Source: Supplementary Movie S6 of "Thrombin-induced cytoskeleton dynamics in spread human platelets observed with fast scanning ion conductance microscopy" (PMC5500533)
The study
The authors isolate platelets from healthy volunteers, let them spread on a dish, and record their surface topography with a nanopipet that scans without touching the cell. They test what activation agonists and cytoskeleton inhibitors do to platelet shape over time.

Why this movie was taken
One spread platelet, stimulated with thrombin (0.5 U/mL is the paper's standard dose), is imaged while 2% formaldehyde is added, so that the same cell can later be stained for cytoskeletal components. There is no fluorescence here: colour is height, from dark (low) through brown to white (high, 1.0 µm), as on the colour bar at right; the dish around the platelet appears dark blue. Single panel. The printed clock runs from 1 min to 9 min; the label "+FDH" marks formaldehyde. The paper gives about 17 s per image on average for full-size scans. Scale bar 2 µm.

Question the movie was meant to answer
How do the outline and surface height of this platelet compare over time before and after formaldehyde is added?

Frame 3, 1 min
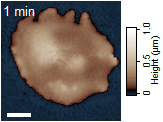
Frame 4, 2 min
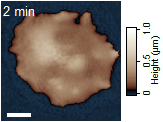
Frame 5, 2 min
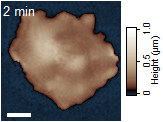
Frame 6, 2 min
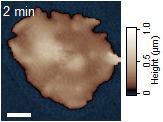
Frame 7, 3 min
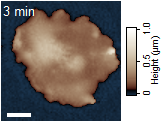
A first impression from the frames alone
A raised rim appears to travel sideways along the margin for several micrometres. Frames: the tallest point of this flank lies beside the smaller central rise in frames 3-6. It then sits progressively closer to the scalloped side in frames 7, 8 and 9, and forms a rim and raised tip near its end in frames 10-11. The shift from frame 6 to 11 is roughly 3 µm, all in one direction. The notes treat each step as a local ruffle, sometimes 'travelling or regrown'. A one-way sequence over this many images looks more like a lateral wave of protrusion and folding. Established: lateral actin waves run along the edge of several other cell types. Inference: similar excitable actin dynamics in a spread platelet, with the fold as its height signature.

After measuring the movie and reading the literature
Edge fold glides sideways: the paper's lamellipodium wave
A raised fold on the rim of this thrombin-stimulated platelet slid about 3.5 micrometres along the edge in about two minutes, and the source paper already describes, tracks and times edge waves of this kind.

The deciding test comes first. Fast imaging of this flank would show whether one fold slides or several rise in turn, and it cannot be run: images are 22 s apart. Cause is also untested here, because the live images carry no actin label.

What is seen is one event in one platelet. After converting colour to height and unwrapping the margin, the kymograph shows a slanted band on the right flank. The tallest rim point stays near 0 degrees in frames 3-6, then moves to about 46 degrees by frame 11. That is 3.45 µm in about 110 s, or 31-34 nm/s. So the travel is frames 6-11, not 3-11. Against surrogates that keep persistence but have no net direction, 0 of 300 reach the observed score. Against it: the moving line beats a static bump only modestly (0.148 against 0.113), the raised patches do not overlap in the last two steps, and progress stops after frame 11. The outline alone shows no significant line. After fixation the signal is gone.

A second band runs the opposite way on the lower margin of the same platelet. Elsewhere, travelling bands pass the stricter test in 5 of 8 later windows of S2 and 1 of 2 windows of thrombin-stimulated S1b, and in 0 of 2 windows in S2 frames 1-40 and 0 of 2 windows of unstimulated S1a (uncorrected). In S3a, at about 4 s per image, a bulge is seen sliding (by eye). That makes 3 of 5 movies. S4 and S5 were tested only with a null that proved too weak.

The paper already reports this. Its 'lamellipodium waves' move along the platelet edge with no preferred direction at 30-100 nm/s. Fig. 2 gives 72 waves on three platelets, mean near 50 nm/s, lifetime near 100 s. Fig. 1d, Suppl. Fig. 1c and Suppl. Fig. 2a show such waves image by image. This wave fits, at the slow end, though it is not itself pointed out.

The reader's mechanism, excitable actin dynamics, is only partly supported. The paper finds that cytochalasin D removes the waves, but dynein inhibitors also lower activity, and the authors note a speed below that of typical actin waves. The only paper opened was the source; other papers were seen as listings. Verdict: true observation, already in the source paper, low interest.

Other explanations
(1) Separate ruffles rising next to each other in order. For: no overlap in frames 9-10 and 10-11, a new spike near the old site in frame 11, the jumps after frame 11. Against: ordered progress in frames 6-11, overlap in frames 6-9, standing null 0 of 300, visible sliding at about 4 s in S3a (another platelet). About 7% for the whole sequence, about 25% for the last step. The deciding test, fast imaging of this flank, cannot be run.
(2) Drift, scan or threshold artefact. For: the fold meets the scan border in frame 6. Against: centroid moves 1-3 px, central rises stay, fixed platelet still. About 1%.
(3) Excitable lateral actin wave as mechanism. Not exclusive with the best explanation. For: actin dependence. Against or open: slower than usual, dynein inhibitors also act, no actin label live. Cannot tell here.

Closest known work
PMC5500533 (source, the only paper opened): same phenomenon, preparation, method, speed range and lifetime. What is left is only one more individual wave, with its height history.
Not opened, listing only: PMC4289068 (circular dorsal ruffles as actin waves on fibroblasts; dorsal rings, other cell); PMC6705860 (two actin waves in crawling microglia); PMC12355061 (SICM of confined platelets; its listing does not mention edge waves).

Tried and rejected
Radius kymograph: no significant line, p about 0.06. Lag-1 angular cross-correlation in S6 peaks near zero. Edge cross-correlation in S3a gave no speed, best shift 0-4 rows. Shuffled-order p-values are near zero even in quiet sequences (S2 frames 1-20, EHNA late), so that null was replaced by standing surrogates. Under the shuffle, ciliobrevin D pre-drug panel was not significant (p 0.13) and its late panel was high (0.155), against the expected order; body height had risen strongly by then. With standing surrogates, S2 windows 81-100, 141-160 and 161-180 and S1b 30-49 were not significant, and static scores exceeded moving ones in S2 101-120, 141-160, 161-180 and S1b 30-49.

